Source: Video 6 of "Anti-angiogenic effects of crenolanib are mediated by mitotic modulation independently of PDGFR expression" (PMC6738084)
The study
The authors test how crenolanib, a drug designed against the PDGF receptors and also targeting FLT3, acts on human endothelial cells, pericytes, tumour cells and fibroblasts in culture, and on tumours grown on the chick chorioallantoic membrane.

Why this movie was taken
It is the drug-treated half of a co-culture test; Video 5 is the DMSO control. Human umbilical vein endothelial cells (HUVEC) and primary human brain pericytes were each labelled with a CellTracker dye and cultured together in growth factor-reduced Matrigel with 5 µM crenolanib. The dyes mark cell type only. The results text and figure legend give HUVEC as green and pericytes as red, but the methods give the opposite dyes and the supplement calls both green, so the colour assignment is not certain. Single panel, live confocal imaging (Nikon A1R) for about 10 h. The supplement says one frame per hour, which does not fit the 96 frames in the file; the exact interval is unknown. No scale bar or clock is visible.

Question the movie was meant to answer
How do endothelial cells and pericytes arrange themselves relative to each other over time when crenolanib is present?

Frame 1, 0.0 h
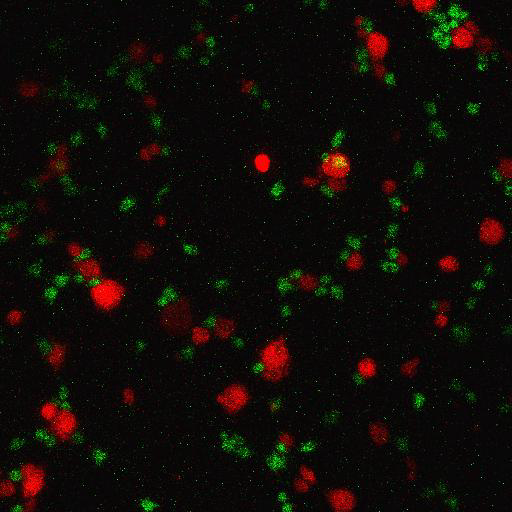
Two cell types that build small vessels have been mixed in a laminin-rich matrix, and at this point they have barely begun to organise. In other Matrigel cultures, endothelial cells grip the matrix through integrins, spread, pull on it and link into cords within hours. Endothelial cells also release PDGF-BB, which draws pericytes toward them through PDGFRβ. Crenolanib blocks that receptor, so the movie asks whether pericytes can still move to and settle along endothelial cells, and whether the endothelial cells still form cords.

The smaller, more numerous cells are HUVEC and the larger, rounder cells of varied size are pericytes, if the results text has the dyes right; the paper's own descriptions conflict. Nearly all cells of both types are compact, with only a few slightly elongated small cells and no continuous cords, as expected soon after embedding. Many small cells sit singly, but others already touch large cells or form short mixed clusters. These contacts probably date from mixing and settling, so contact alone cannot be read as recruitment. One large cell carries both dye signals, which could mean a small cell overlapping it in depth, or uptake of labelled material. Dim cells probably lie out of focus, so their weak signal says little about health.

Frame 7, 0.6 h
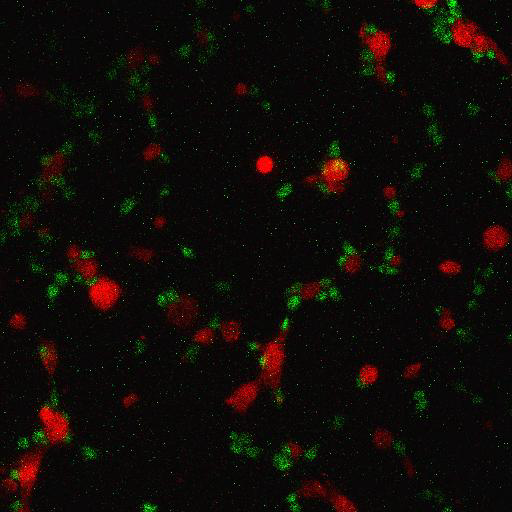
The larger cells have started to spread and link up, while most smaller cells stay compact and are carried along or sit against them. Below the centre, a large cell first sharpens into a point facing a nearby small cell, then lengthens into a tapered process. By about 0.4 h it has joined a second large cell at its other end, and by 0.6 h it meets the small cell, which is now stretched and has shifted toward it. Neighbouring small cells shift the same way, so a mixed chain is forming, probably through actin-driven protrusion and traction passed through contacts and matrix. Large cells near the lower and upper-right edges elongate too, but several isolated ones remain round.

Crenolanib therefore has not abolished protrusion or contact between the two types. If the larger cells are pericytes, they can extend without full PDGFRβ signalling; if the dyes are reversed, this is early endothelial cord formation.

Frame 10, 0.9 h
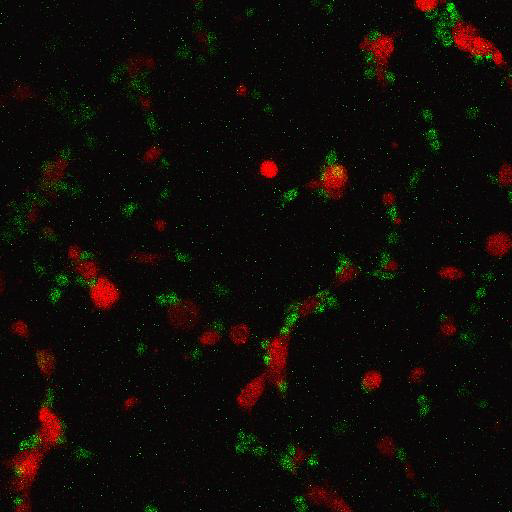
The mixed chain is tightening and recruiting its next members, so cells that began as separate clusters are now pulling on one another. Below the centre, the small cell at the large cell's tip is drawn against the cluster above, closing the gap into a nearly continuous strand. The next large cell along then sharpens into a point facing the strand and moves toward it, while a small cell on its far side stretches into a thin spindle. Extension followed by shortening fits protrusion, adhesion and then actomyosin contraction.

Two round cells beside the chain also shift toward it, the nearer one further, without elongating. They are probably being carried by strained matrix, although some field drift adds to this. Elsewhere the upper-right group retracts its pointed end and compacts, and the lower-left large cells press together.

Small cells now stretch too, but mostly at junctions. Crenolanib has not stopped this contractile assembly; without the control, partial slowing cannot be judged.

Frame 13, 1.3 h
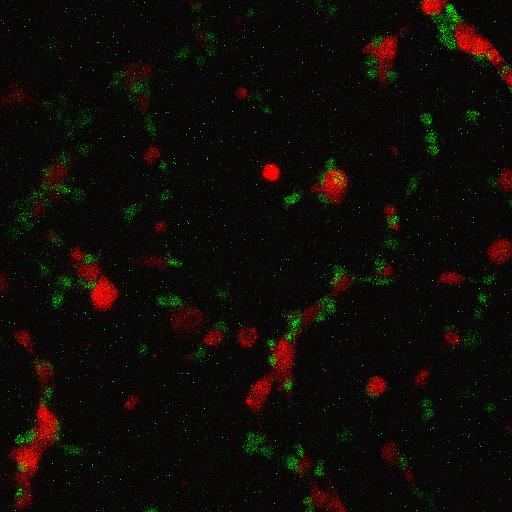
The mixed chain is gaining a new link, this time because a small cell reaches across the gap. The spindle-shaped small cell beyond the chain's upper end sends a thin process back toward the next large cell and nearly touches it by 1.3 h, while that large cell closes on the strand below. The trio further up packs more tightly. Protrusion at the tip and traction behind it are probably working together, with strained matrix perhaps guiding the direction.

The same behaviour appears elsewhere. At the lower left, a formerly round large cell tapers toward its neighbour, building a second mixed column; further up, a small cell and a spindle-shaped large cell come together. The upper-right group pushes out a fine new process, so its earlier retraction was not final.

Both cell types therefore still protrude in crenolanib, although isolated large cells remain round. Uneven movement across the field suggests drift plus matrix deformation, so displacement alone does not show migration.

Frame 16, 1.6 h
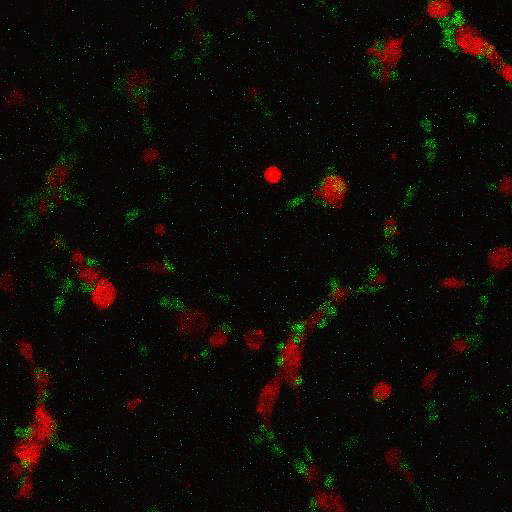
The main chain is now growing from its lower end, where both cell types reach into the same gap. The lowest large cell lengthens into a taper pointing at a clump of small cells, and the clump loosens into a line running from that tip to the mixed group at the lower edge. By 1.6 h only small gaps remain, so two separate assemblies have almost become one cord. Mutual extension suggests cells sensing tension in the matrix between them, though a secreted attractant could also guide it.

At the upper end, the bridging small cell meets the strand, then thickens and shortens as the trio behind it moves closer, consistent with a contact that now bears load. The upper-right group's fine process lengthens toward the neighbouring strand, and a small cell beside the double-labelled large cell stretches out to reach it.

Crenolanib thus still permits long-range linking between the two types, while several isolated large cells stay round, perhaps for lack of nearby partners or because they are less healthy.

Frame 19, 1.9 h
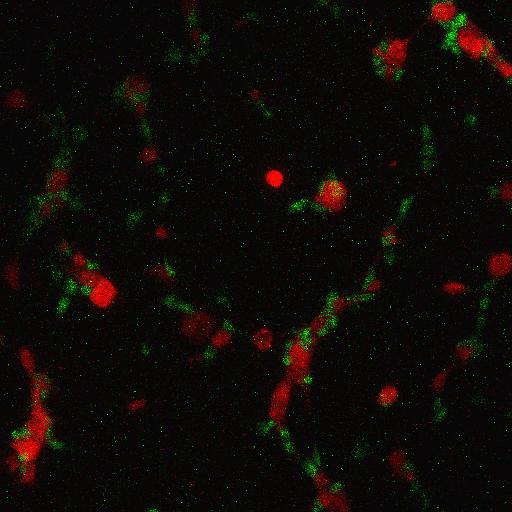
The main chain is coming under tension along its length, drawing its members into line. The lowest large cell narrows and swings inward under the cell above it, moving further than the nearby isolated round cell, so drift alone does not explain the shift. The two small cells at its tip merge into one slim line toward the lower group, though a small gap remains. Actomyosin pull from both ends would straighten a cord in this way. At the upper end, the trio and the cells beyond it are drawn closer, and a spindle-shaped small cell lengthens along the same path.

A second mixed cord is assembling to the right: small cells string out below a large round cell, and a tapered large cell points up toward the next large cell while a small cell closes in beneath it.

Crenolanib therefore permits mixed alignment at several sites. The isolated large cells stay round, perhaps because they lack adhesive partners to pull against.

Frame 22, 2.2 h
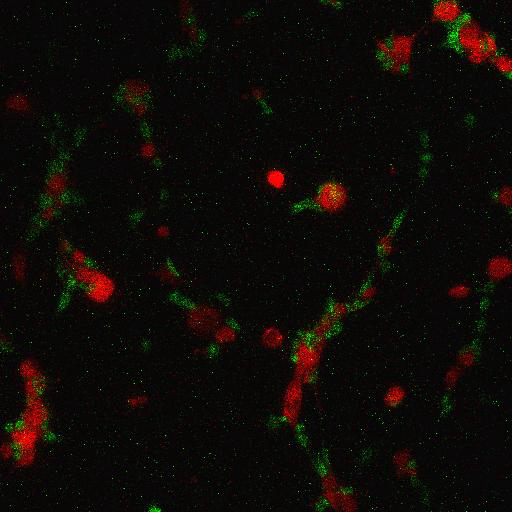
The assembled cords are now shortening more than gaining members, which fits actomyosin contraction carried through cell contacts and the matrix. The lower-left mixed column draws in from both ends and thickens, a change that uniform drift cannot produce. In the second cord to the right, the tapered large cell shortens and closes on the large cell above, with the small cell below following. These cells behave as load-bearing links.

The main chain keeps straightening: its lowest large cell swings inward by about twice as much as the nearby isolated round cell, while the trio and spindle cell at the upper end are drawn down toward the strand. At the lower end the small cells move with the chain, but a narrow gap remains.

Small cells stay along the flanks and junctions of large cells as the cords shorten, so mixed contacts survive this pull in crenolanib. That may reflect adhesion or simple entrapment, and cannot show normal pericyte coverage. The isolated large cells still remain round.

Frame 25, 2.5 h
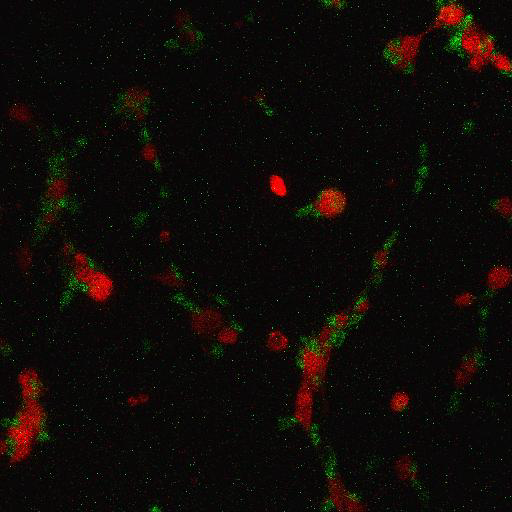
The main chain is reeling in its upper arm. The large cell and attached small cells there move down about three times further than the thick strand, the stretch between them moves by an intermediate amount, and the strand itself sinks no further than the nearby isolated cell. This graded motion shortens the arm and cannot come from uniform field drift, so it fits actomyosin contraction along linked cells. The separate spindle of small cells beyond the tip follows without closing the gap, so matrix strain probably carries it, though active migration is possible.

At the upper right, the fine process between the pointed large cell and its neighbouring strand thickens into a tapered bridge as the two draw closer, suggesting that it has attached and now bears load. In the second cord, the two large cells press together.

One bright, isolated large cell progressively elongates into an oval, so isolation alone does not keep cells round in crenolanib, as I suggested earlier. It may be polarizing or being stretched by the matrix. Other isolated cells stay round.

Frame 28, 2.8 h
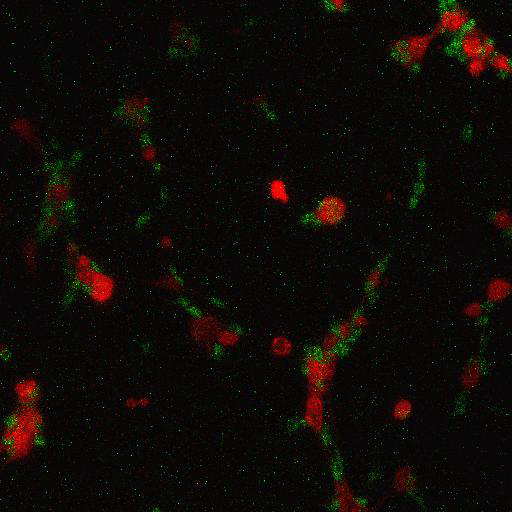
The cords keep shortening, and one side effect is that the main chain loses ground on a possible partner. Its upper arm is hauled toward the thick strand, well beyond the general drift, while the small-cell spindle beyond follows more slowly, so the gap between them widens. Contraction within the linked cells thus outpaces whatever carries the spindle, which fits loose coupling through matrix better than active pursuit. At the lower end the linking small cells align more closely and are now nearly continuous.

At the upper right, the pointed large cell moves against the drift as its bridge shortens and thickens, supporting a load-bearing attachment. In the second cord, a once-separate large cell moves in beside the upper round cell, with small cells at the junction.

At the far left, two dim large cells lengthen and move in from opposite sides of a small-cell-rich cluster, the upper one tapering toward it. Mixed recruitment therefore continues in crenolanib, by migration, traction or both. The bright isolated cell becomes blunt and lobed, so its oval shape was not stable polarization.

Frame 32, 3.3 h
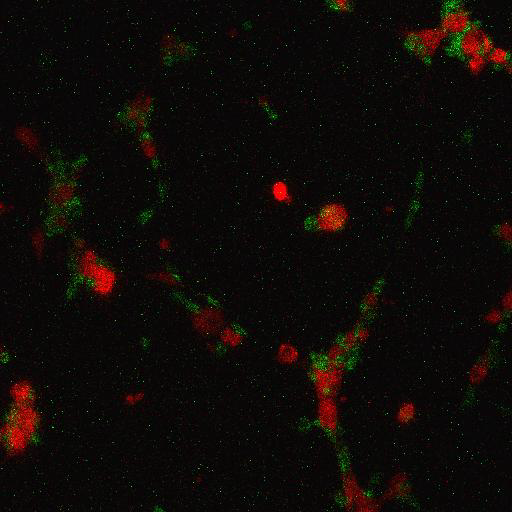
The linked cells are converting reach into closure, with cells drawn against partners they had only touched by thin processes. At the upper right, the pointed large cell moves toward its nearly stationary neighbouring strand until it abuts it, and the bridge largely disappears into the cell body, as expected if the attachment was load-bearing. At the lower edge, the mixed group and a dim large cell converge from opposite sides and appear joined by a tapered link. Drift cannot produce this convergence, so traction is likely.

The main chain's upper arm keeps descending faster than isolated cells nearby. The small-cell spindle beyond thins and extends downward, so the gap no longer widens appreciably; it may be protruding actively or being stretched by strained matrix. At the upper left, a formerly round large cell lengthens as its larger neighbour tapers into it, starting another mixed cord.

Mixed cords thus still consolidate in crenolanib, with small cells retained at their flanks and junctions.

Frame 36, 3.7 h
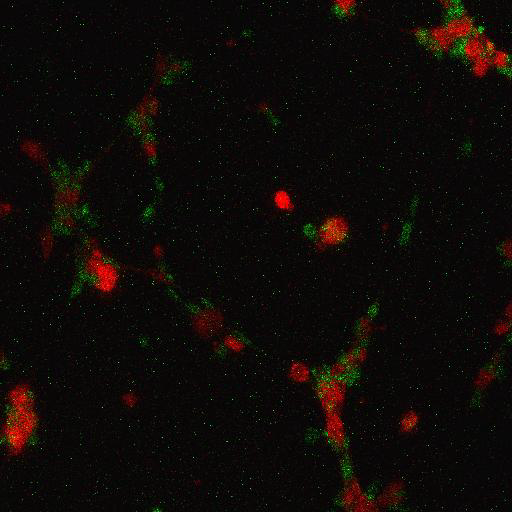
The separate cords are now being wired into a network by long, thin processes that close gaps of several cell widths. At the left, the dim spindle-shaped large cell extends a fine process until it appears to reach the bright mixed cluster. Above, a large cell tapers down to meet the mixed strand, and a very faint process seems to run from that strand toward the small-cell-rich cluster. Actin-driven protrusion probably makes these links; contraction could load them later.

The round large cell beside the main chain moves clearly faster than isolated cells and nearly touches the strand, while a small cell reaches toward it. It stays round, so matrix traction is likelier than spreading migration.

Contraction continues: the upper-right pointed cell packs into its neighbours, and the main chain's upper arm shortens, its tip cell compacting. The gap to the small-cell spindle widens slightly again, so my earlier suggestion that it had stabilized does not hold. Crenolanib thus leaves large-cell protrusion intact.

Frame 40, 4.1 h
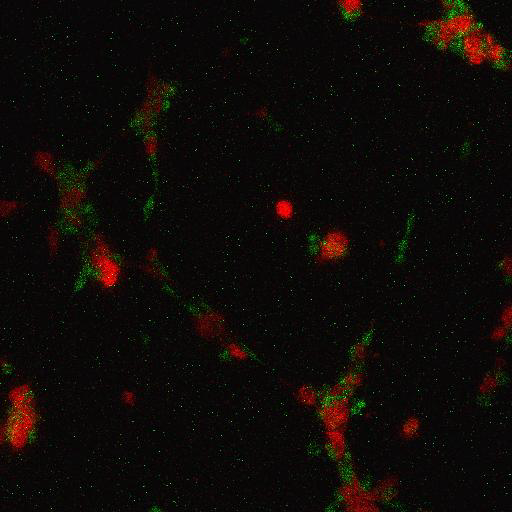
The main chain is contracting toward the mixed group at its lower end while its flank begins to connect to the neighbouring cord. The thick strand and upper arm move down several times further than the isolated round cell nearby, so drift alone cannot explain the shortening. The round large cell beside the strand is pulled in until it abuts it, still round. From the cord to its left, a small cell sends a tapered process toward this large cell, which seems to extend a faint process in return, leaving only a short gap.

Small cells elongate elsewhere too: those below the upper-left strand merge into a thin, nearly continuous line, and the one at the main chain's tip narrows toward the distant spindle. At the upper right, a fine large-cell process now seems to span the gap to the separate cluster.

One small cell rounds into a distinct body at the main strand's flank, perhaps squeezed outward by compaction or loosening its adhesions. In crenolanib, mixed contacts mostly persist but can rearrange.

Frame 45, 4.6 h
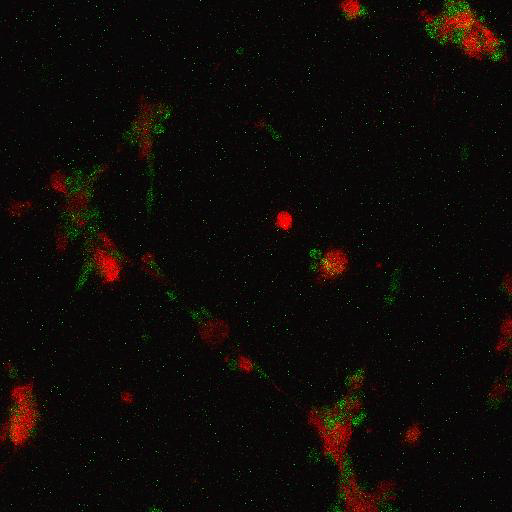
The left-hand cord and main chain now appear physically joined. A fine large-cell process first reaches out from the formerly round cell on the main chain's flank, and by 4.6 h a faint, nearly continuous thread runs to the tip of the other cord. Meanwhile that large cell stops being round and flattens into the strand, which becomes a wedge. Its roundness during capture therefore did not reflect a permanent inability to spread; adhesion to partners probably lets it.

The chain's upper arm keeps collapsing downward, several times further than the isolated round cell, and its small cells crowd together. The distant small-cell spindle loses about two-fifths of its length near 4.3 h because its trailing end snaps forward while its leading end keeps a steady pace; it then re-extends only partly. A rear adhesion has probably let go, which would happen in migrating cells or in cells pulled by strained matrix. The gap to the arm stays about constant.

At the left, a round large cell is drawn against the small-cell-rich cluster, and the strand above moves toward it. Crenolanib still permits cord-to-cord linkage and mixed compaction.

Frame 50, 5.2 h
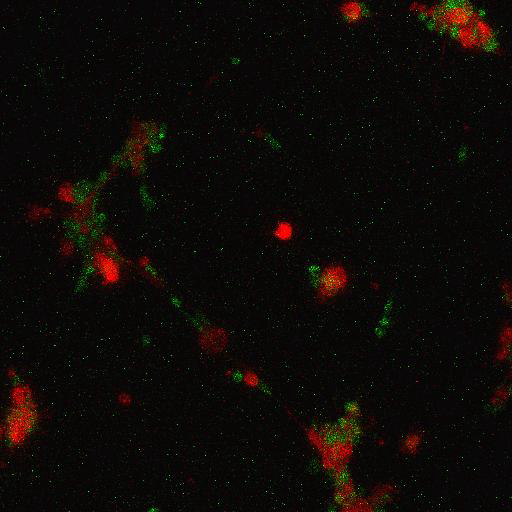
The left-hand cord is now being stretched toward the main chain. The cord's tip cell follows the contracting strand, keeping about the same distance from it, while the round large cell behind it moves only about half as far. The gap within the cord therefore widens, and the small cells further back stretch along its axis. This fits a thread that bears load, but the thread stays faint and the unattached double-labelled large cell moves about as far as the tip, so strained matrix could be doing the pulling.

The main chain's arm keeps collapsing. Unattached cells move more the closer they lie to the path above it, with the distant small-cell spindle nearly matching the arm. This gradient fits strained matrix better than uniform drift. The spindle resolves into several bead-like small cells and still does not join.

At the left, the upper strand and small-cell-rich cluster converge, and small cells now fill the gap as a nearly continuous bridge. The strand's trailing line of small cells shortens, probably losing its distal hold. In crenolanib, mixed cords still fuse and probably transmit force.

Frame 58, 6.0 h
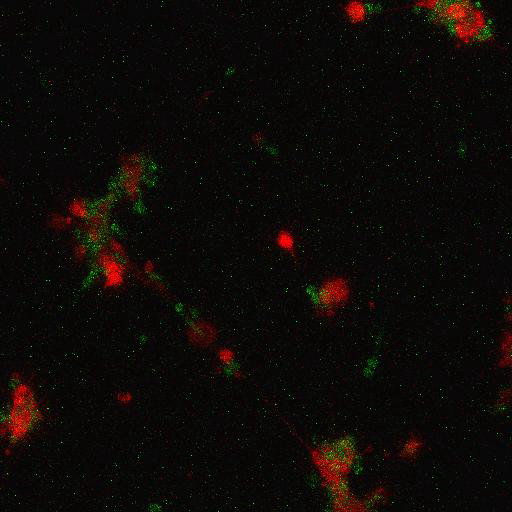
The left-hand cord has reversed direction and is pulling back from the main chain. Its tip cell, which had been following the chain, drifts back slowly and then, after about 5.7 h, retreats quickly toward the round large cell, roughly halving the gap. Its leading small cell loses its stretch, and the large cell overtakes its trailing neighbour. The thread looks continuous at 5.3 h; later it shows mainly near the main chain, with a faint middle. Loss of grip and elastic recoil would fit, but the cord's own contraction may contribute, since the round cell also shifts back. If the link bore load, it was therefore temporary, or at least yielded.

The main chain's arm is now absorbed into its wedge. At the upper right, a small cell stretches from a round large cell toward a fine process from the cluster, nearly linking them.

The bright isolated large cell puts out a thin process toward the double-labelled cell by 6.0 h, so prolonged rounding in crenolanib does not mean lost protrusive ability.

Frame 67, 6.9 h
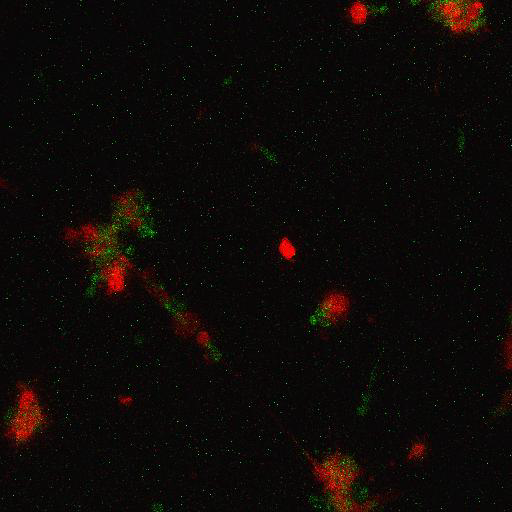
The left-hand cord, now apparently free of the main chain, contracts into a compact mixed column. Its tip cell keeps retreating until it abuts the round large cell, which moves toward the left cluster and flattens into line, while the small cells between them pack into a nearly continuous rod. Motion continues well after any quick recoil should have ended, so the cord's own actomyosin contraction now looks more important. The thread stays attached to the main wedge and can be followed across about half of the widened gap, with only faint specks beyond, so it has either thinned toward the column or let go there.

The left cluster compacts too: its upper strand moves down several times further than the unattached cells nearby, carrying its flanking small cells along.

The distant small-cell spindle stretches thin and now moves faster than the main wedge, so the gap between them shrinks. Strained matrix alone explains this less well, and active migration becomes more plausible.

The bright isolated large cell loses its process by about 6.5 h and becomes compact again. In crenolanib it can probe, but here that reach did not produce a lasting link.

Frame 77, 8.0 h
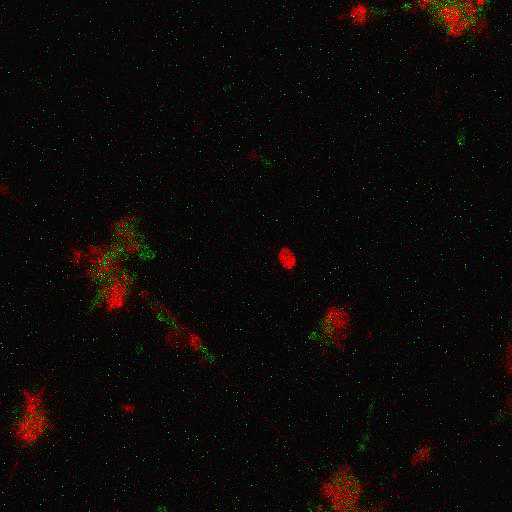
The left cluster is now moving bodily toward its side column, and the column shortens as it comes. The cluster's upper strand and its bright large cell sink by similar amounts, two to three times further than unattached cells, so the cluster travels more than it folds. The column's near end sinks with it, while its free tip draws in less than half as far; the column loses roughly a seventh of its length and its two large cells near the tip press together. This fits continuing actomyosin contraction. Small cells stay along the flanks, and one extends a thin process outward by about 7.5 h.

Faint fragments line up across most of the gap between the column's tip and the main wedge, so the thread has probably thinned rather than broken.

The small-cell spindle travels at least twice as far as the wedge, nearly closing their gap, which strengthens the case for active migration, although local matrix strain could help. The wedge grows rounder, whereas the lower-left mass puts out fine processes. In crenolanib, compaction thus proceeds without ending protrusion.

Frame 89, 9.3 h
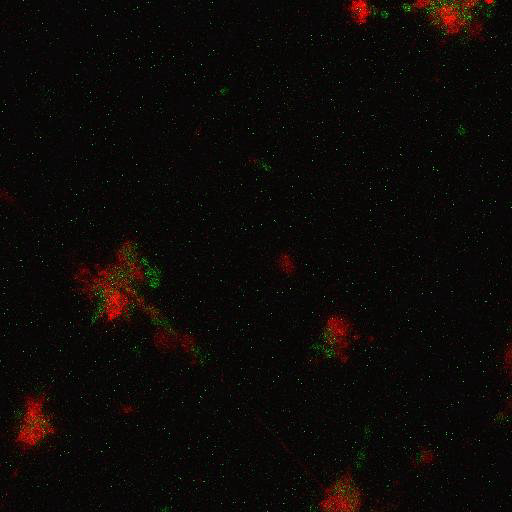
The left cluster is now compacting toward a single aggregate and reeling its side column in. Its upper end sinks roughly twice as far as its bright lower cell and well beyond nearby unattached cells. The column's tip keeps drawing slowly toward the cluster, and by about 9 h the slender mixed bridge between them is clearly continuous. Continued actomyosin contraction through these contacts fits best. Small cells on the cluster's outer flank gather into rounded bodies, perhaps squeezed outward or losing grip on the matrix, though they stay attached.

The unattached double-labelled large body, smooth earlier, becomes lobed and carries small round bodies on its surface. A loosening cell clump or blebbing in a dying cell would both look like this.

A fine thread still runs from the main wedge toward the column, but it does not hold the tip in place. The small-cell spindle shortens and fades without visibly joining the wedge, weakening my case for active migration.

The lower-left mass's fine processes shorten and fragment, and the small cell stretched at the upper right rounds up. Retraction now outweighs extension at several sites in crenolanib, although isolated cells' dimming probably reflects focus or bleaching.

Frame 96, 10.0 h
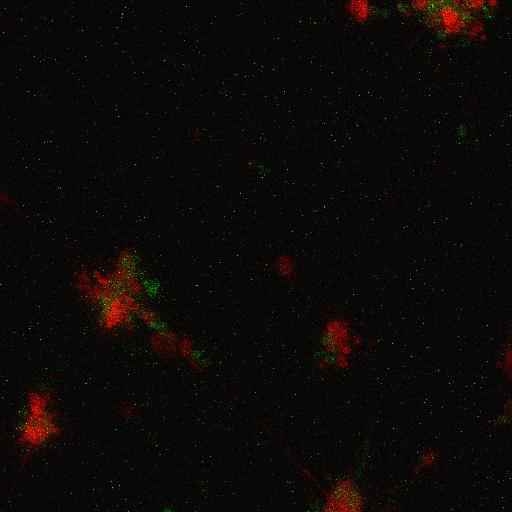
The left cluster is again being pulled bodily toward its side column, rather than folding in on itself. Its upper end and bright lower cell sink by about the same amount, roughly three times the nearby isolated large cell's shift, while the column's large cells move little. The mixed bridge between them shortens slightly, consistent with slow actomyosin contraction. Small cells that flared from the cluster's lower flank draw in against it, but those on the opposite flank remain attached.

Protrusion has not ended: the small round cell beside the main wedge, which also carries both signals and is separate from the lobed body further up, puts out a tail pointing at the wedge, with faint signal between them. The thread toward the column also persists. The small-cell spindle stretches again and nearly reaches the wedge, so its earlier shortening was not final, although its dimness leaves contact uncertain.

After about 10 h in crenolanib, the two types form compact mixed aggregates with a few thin links. In the DMSO companion field, cells also aggregate, but their clusters become joined by a thick mixed cord crossing the field. The lack of such a cord may therefore be a drug effect, although one sparser field cannot show it.

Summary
Endothelial cells and pericytes, mixed in Matrigel with crenolanib, built multicellular cords by reaching, attaching and pulling, then collapsed them into compact aggregates. At 0.0 h nearly all cells were compact, though some already touched. By 1.9 h large cells had elongated into chains, with small cells along their flanks and at junctions. From about 2 h shortening dominated: the main chain had become a thick strand with a short arm by 3.3 h and a wedge by 6.0 h. Actomyosin traction through contacts and matrix is the likely cause, but was not measured; in epithelial cells on Matrigel, blocking myosin II slows such patterning (PMC6834294). Meanwhile fine processes linked separate cords; the left-hand column followed the main chain around 5 h, then pulled back by 6 h and was drawn into the left cluster by 9 h. By 10.0 h several mixed aggregates remained, with few thin links and no continuous network. Times are approximate because the frame interval is uncertain, and dimming limits what can be said about late contacts.

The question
The movie answers partly. With crenolanib present, the two types assemble together: they align in mixed cords (0.6–1.9 h), stay associated as these shorten (3.3–6.0 h) and end in shared aggregates (10.0 h). They do not visibly separate. Crenolanib therefore did not abolish protrusion, contact or co-assembly. In the DMSO companion movie the cells also gather into mixed aggregates, so compaction is not specific to the drug. There, however, a mixed cord joins the clusters by about 6–7 h and thickens until it crosses the field, whereas under crenolanib the largest connected group spans about a third of it. That fits weaker cord maintenance, but it is one field each, and the DMSO field started about a quarter denser. In the companion single-type cultures, small, even-sized cells form cords alone in one field, while larger, variable cells mostly stay round; this supports calling the small cells HUVEC and the large ones pericytes, without proving it. Early contacts, matrix traction and entrapment mean association does not prove PDGFRβ-dependent recruitment, and pericyte coverage would need repeated, density-matched fields.

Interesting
First, unattached cells move unequally: at 4.6–5.2 h the small-cell spindle above the contracting arm moved as far as the arm, the double-labelled body half as far, and a far-left cell hardly at all. Contracting cords may drag matrix over several cell widths and bring in cells passively. I am moderately confident; uniform drift cannot explain it, but active migration could contribute. Embedded beads would map strain, and blebbistatin should reduce it.

Second, a very thin process from the main wedge toward the left-hand column is still faintly visible at 10.0 h, although the column pulled away by 6.0 h. It could be a slack or stretched membrane tether, or a retraction fibre. I am confident it persists, but unsure of its continuity or load. Membrane and actin labels with laser cutting would test this.

Third, the double-labelled large body, mostly smooth at 6.0 h, becomes lobed from about 8 h and carries small rounded bodies by 10.0 h. It may have been a cell clump that loosened, or a blebbing, dying cell. Confidence in the shape is high, in the cause low. Nuclear and caspase reporters, in drug and DMSO, would distinguish them.

